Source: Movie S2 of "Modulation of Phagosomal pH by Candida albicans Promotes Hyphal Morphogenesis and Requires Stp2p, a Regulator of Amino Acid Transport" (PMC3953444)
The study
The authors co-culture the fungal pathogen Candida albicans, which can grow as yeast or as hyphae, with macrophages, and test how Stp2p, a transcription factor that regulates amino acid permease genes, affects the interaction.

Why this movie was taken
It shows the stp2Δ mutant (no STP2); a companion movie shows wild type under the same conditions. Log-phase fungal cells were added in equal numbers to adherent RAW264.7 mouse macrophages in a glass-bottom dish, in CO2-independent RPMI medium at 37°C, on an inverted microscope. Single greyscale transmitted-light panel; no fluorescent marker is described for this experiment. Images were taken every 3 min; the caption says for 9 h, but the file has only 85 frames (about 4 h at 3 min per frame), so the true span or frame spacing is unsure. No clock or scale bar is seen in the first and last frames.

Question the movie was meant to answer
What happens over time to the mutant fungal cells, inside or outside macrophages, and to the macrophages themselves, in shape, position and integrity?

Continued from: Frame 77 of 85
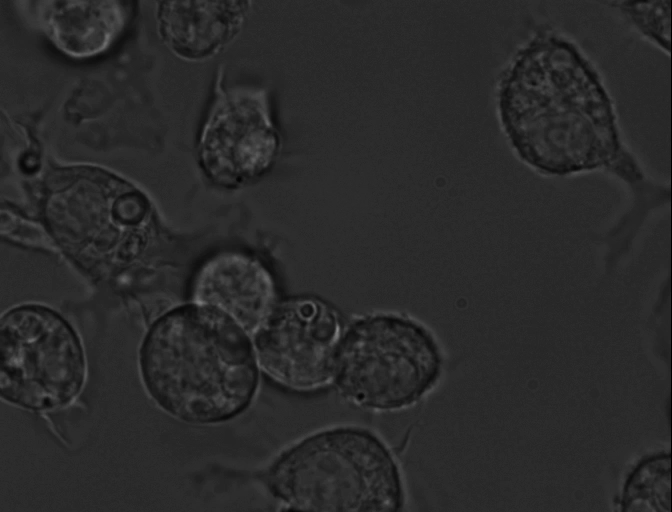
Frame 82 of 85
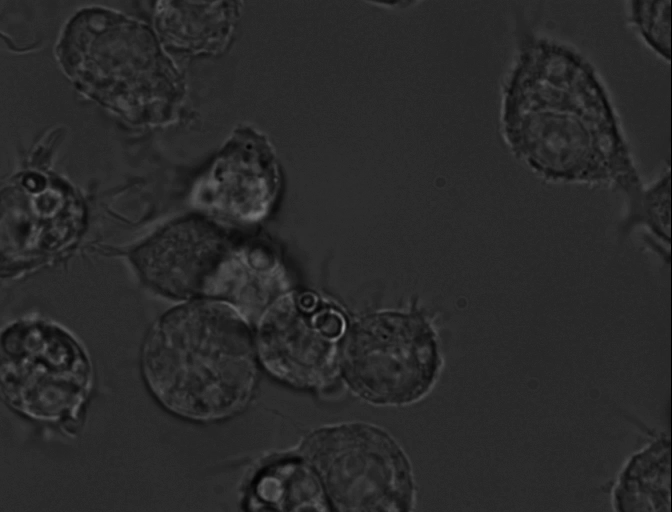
The probable mutant yeasts still travel as round bodies inside crawling macrophages, and none has formed a hypha. In the central host the larger body and its small ring have come back into sharp focus, side by side and little changed in size. This supports a stalled bud or two bodies sharing a phagosome, and argues against visible digestion so far.

A tapered macrophage drove in from the edge of the field with a single thin-rimmed body in its leading tip, then pressed against the round putative daughter, leaving a thin tail. It is probably the tapered cell that had left, as its shape, cargo and path match. Its body is now hard to follow: a similar pale ring lies where the two cells overlap, which more likely reflects overlap than transfer. The other recently arrived macrophage meanwhile fell back toward the edge with its larger rimmed body and a grainy oval one. The bead I took for a vesicle drawn into a retraction fibre moved with this cell and now lies within its outline, so it was more likely its own cargo or something it picked up.

The macrophage that had touched the dividing pair also joined the cluster, and another loaded cell entered below. No host has visibly lysed.

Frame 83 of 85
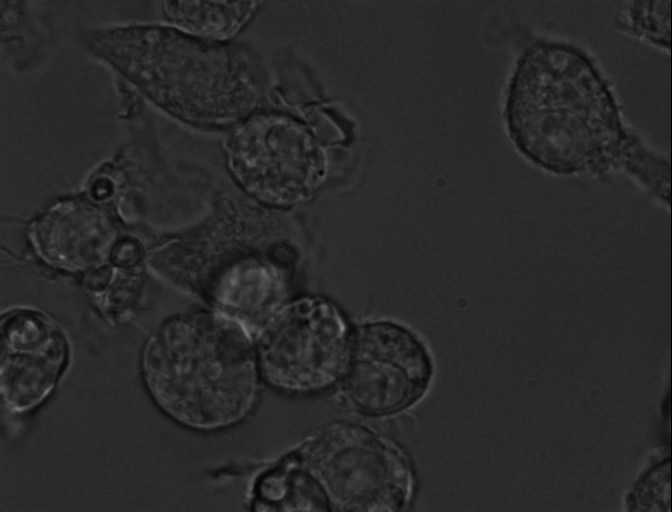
The macrophage that had fallen back has flattened and spread toward the cluster, and its probable yeasts are now scattered to its edges. One dark-rimmed body, the former bead, lies at its outer margin and a larger one lies on the side facing the cluster, beside a small lobe full of vesicles, whereas a frame ago its rimmed compartments sat close together within a rounded cell. Actin-driven spreading probably thinned the cell and pushed these stiff bodies outward. Both are smooth and have no germ tube; being at the margin does not show that they are escaping.

The pale ring where the tapered macrophage overlaps the putative daughter persists with a darker rim, so it is a real body, most likely the one the tapered cell carried in its leading tip, though transfer cannot be excluded. The central host's pair has blurred again, probably through rotation or defocus. The macrophage that had joined the cluster left it, contacted a newly elongated neighbour and raised folded ruffles on its free side. Neither hyphae nor host lysis is visible.

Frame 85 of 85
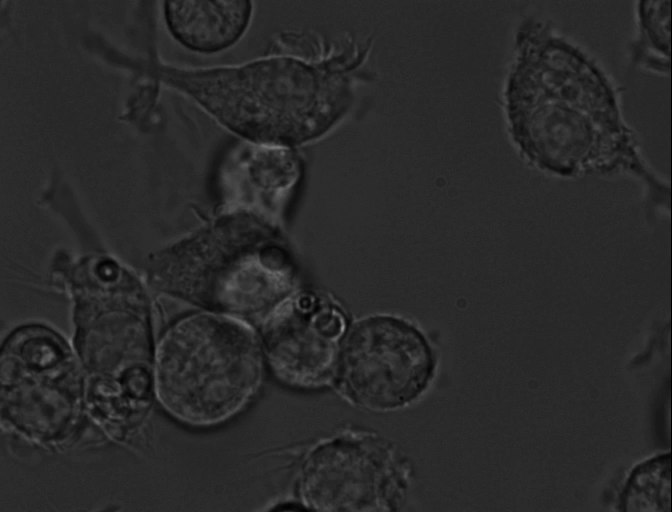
The probable mutant yeasts end the movie as smooth round bodies inside living, crawling macrophages. In the central host the small ring and larger body came back into focus side by side, little changed in size and without a projection, so the earlier blur was not digestion; a stalled bud or shared phagosome still fits. The macrophage that had spread toward the cluster then lengthened and wedged itself against it, its two main bodies at opposite ends of a large pale oval. That is probably the nucleus, which may hold them apart as much as the thinning I proposed.

The macrophage that had left the cluster moved back onto it and rounded out of focus, while its neighbour polarised, with a spiky, ruffled front and a long tail. No hypha or host lysis is visible after about 4 h at 3 min per frame, or longer if the caption's 9 h is right. In the companion wild-type movie, which also has 85 frames, filaments stretched a host by about frame 28, a first host burst near frame 43, and hyphae and host remains occupy much of the field at the end. The mutant's lack of both is therefore not due to too short a movie and fits poor filamentation and escape without Stp2p. Assigning the cause still needs a complemented strain and more fields, and shape cannot show phagosome pH or fungal survival.

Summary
Macrophages engulf *C. albicans* and normally acidify the phagosome. Other work shows that wild-type fungus uses amino acids, releases ammonia, raises the surrounding pH and germinates; Stp2p supports the amino acid import, though later studies dispute that ammonia starts hyphae in phagosomes (PMC6134096, PMC7521896). At 3 min per frame, probable stp2Δ yeasts were already inside hosts at 0 min, and another macrophage captured or bound a sphere by about 15 min. The hosts then crawled in bursts, met and parted, carrying smooth, rimmed bodies with them (45–105 min). From about 115 min one body in a rounded host bore a thin projection and a small ring; neither grew, and the projection was lost from view after about 210 min, while the ring persisted. That host almost certainly divided at about 205–215 min, its visible cargo staying in one daughter. More loaded macrophages then crawled in. At about 252 min the bodies were still round, and the hosts in view looked intact and motile. All these times would be longer if the caption's 9 h is right.

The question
Probable mutant yeasts stayed round inside macrophages, moved with them, and neither formed a clear hypha nor visibly escaped (frames 1, 16, 47 and 85). The projection in frame 47 is the only possible germ tube, and it kept the same length for about 30 frames. Macrophages kept crawling, spreading and rounding, and none visibly lysed, although some left the field with their fate unknown. In the companion wild-type movie, filaments stretched a host by about frame 28, the first host burst near frame 43, and hyphae and host remains occupied much of the field by frame 85, so the mutant differs clearly over the same number of frames. Free fungus is barely sampled: the one dark sphere was soon captured or bound. Without labels, some bodies could be vacuoles, and phagosome pH and fungal survival cannot be read. With one field per strain, assigning the phenotype to loss of Stp2p still needs replicates and a complemented strain.

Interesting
1. One fungal body carried a short projection and a lasting small ring (frames 39–70), and a similar ring and body are still together in frame 85. The mutant may start a germ tube or bud and then stall, or the projection may be a phagosomal tubule. Confidence that it did not grow is high; confidence in what it is, low. Calcofluor white, a fungal septin-GFP and a host LAMP1 marker would separate these.

2. The loaded host divided, with its visible cargo in one daughter (frames 69–73). Each daughter was about three-quarters of the parent's diameter, close to the 0.79 expected from halving its volume. Other work found that hyphae spanning both daughters block macrophage division while a filament-defective mutant does not (PMC3430961), and that *Cryptococcus* yeasts often go to one daughter (PMC2535564). Staying round may therefore let the host population keep dividing, with some daughters freed of fungus. Confidence is high for division and low for any bias in inheritance, from one event. Host histone and membrane markers with labelled yeasts, scored over many divisions, would test it.

3. Cargo sat at the rear, the leading tip or either end of the probable nucleus (frames 16, 80 and 85), so its position may follow host polarity and nuclear crowding. Confidence is moderate that position varies, low for the cause. Tracking labelled phagosomes, nuclei and microtubules, with and without nocodazole, would test it.

